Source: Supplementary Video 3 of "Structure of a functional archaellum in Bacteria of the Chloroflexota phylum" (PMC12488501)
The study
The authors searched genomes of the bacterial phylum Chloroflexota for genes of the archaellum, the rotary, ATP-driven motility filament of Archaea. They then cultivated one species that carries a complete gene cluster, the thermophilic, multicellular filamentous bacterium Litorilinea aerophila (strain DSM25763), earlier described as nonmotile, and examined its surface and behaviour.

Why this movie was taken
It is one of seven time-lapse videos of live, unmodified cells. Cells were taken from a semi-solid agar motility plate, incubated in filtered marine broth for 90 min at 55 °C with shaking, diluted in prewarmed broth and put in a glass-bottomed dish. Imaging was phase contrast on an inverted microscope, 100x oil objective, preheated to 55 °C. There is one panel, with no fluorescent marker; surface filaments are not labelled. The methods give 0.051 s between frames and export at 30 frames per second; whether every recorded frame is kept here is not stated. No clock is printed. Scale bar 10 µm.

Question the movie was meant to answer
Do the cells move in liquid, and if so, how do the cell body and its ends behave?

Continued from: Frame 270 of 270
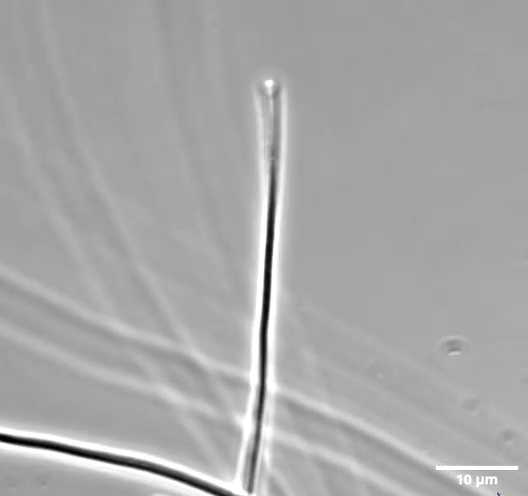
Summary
*Litorilinea aerophila* lives as a flexible chain of cells. Here one chain, about 51 µm long, swims end-first and turns about its long axis. Times assume every recorded frame was kept. It enters at about 3 s (frame 59) and advances at 7–9 µm/s, turning about twice a second, with slow and fast phases within each turn. Its bends, about 14 and 20 µm behind the tip, flip from side to side at nearly fixed distances from it, and parts of the body leave focus at particular stages of the turn. Fixed, slightly helical bends being rotated explain this better than bending waves.

From about 9.5 s (frame 188) thrust and turning stop together. The chain slips back and pivots about a point near its rear, then resumes both in its original direction by about 10.8 s (frame 213). Near 12.5 s (frames 245–248) both stop again, and the chain sways about its front instead. At 13.7 s the rear is tilting out of focus, without an established restart. Archaella turning against a counter-rotating body would couple thrust and rotation in this way, but they are invisible here.

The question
The movie clearly shows that at least one filament moves, and moves actively: it advances at 7–9 µm/s while the in-focus neighbour and the particles stay put. The out-of-focus neighbours drift together by about 5–6 µm from frame 86 on, roughly 0.6 µm/s, so a gentle current may exist at their depth but is far too slow to carry the swimmer. Behaviour of the body and ends is mostly clear. The leading end swings about 2 µm (frames 150–187), and both ends swing opposite to the middle (frames 219–231), as in a turning bent body. Changes in depth favour swimming in liquid over gliding, but distance from the glass was not measured.

The movie answers only partly how movement works. It shows no archaella, motor positions or handedness of rotation. The causes of the stops (frames 188–208 and 245–270) remain unresolved, and no lasting reversal occurs.

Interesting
1. Thrust and turning stop together twice, for about 20 frames or more. Motors may pause, or one end may be held: the chain pivots near its rear in the first stop and about its front, beside an in-focus filament, in the second. Hook-like appendages at the filament poles of this species may join cells (PMC13319060) and could hold an end. The coupling is fairly sure, the cause is not. Tracking isolated filaments with labelled archaella would separate these.

2. One archaellum may not be enough. Drag on a rod this size turning twice a second is roughly 1,000 pN nm, by my estimate, whereas one *Halobacterium* archaellum gives about 160 pN nm (PMC6534597). Electron microscopy of *L. aerophila* finds archaella at the filament poles (PMC13319060), so several motors may work together at one or both ends. Confidence is low to moderate, as viscosity and shape are assumed. Counting archaella per pole, or cutting off one end with a laser, could test this.

3. The neighbouring filaments do not swim while this one does: the in-focus one only bends slightly, and the others drift sideways together. They may lack active archaella, be attached, or be too long; other work suggests that long filaments are nonmotile and shorter ones motile (PMC13319060). The difference is clear for these few filaments, its cause unknown. Long-term tracking by length, combined with archaellin staining or a washing test for attachment, could distinguish these.

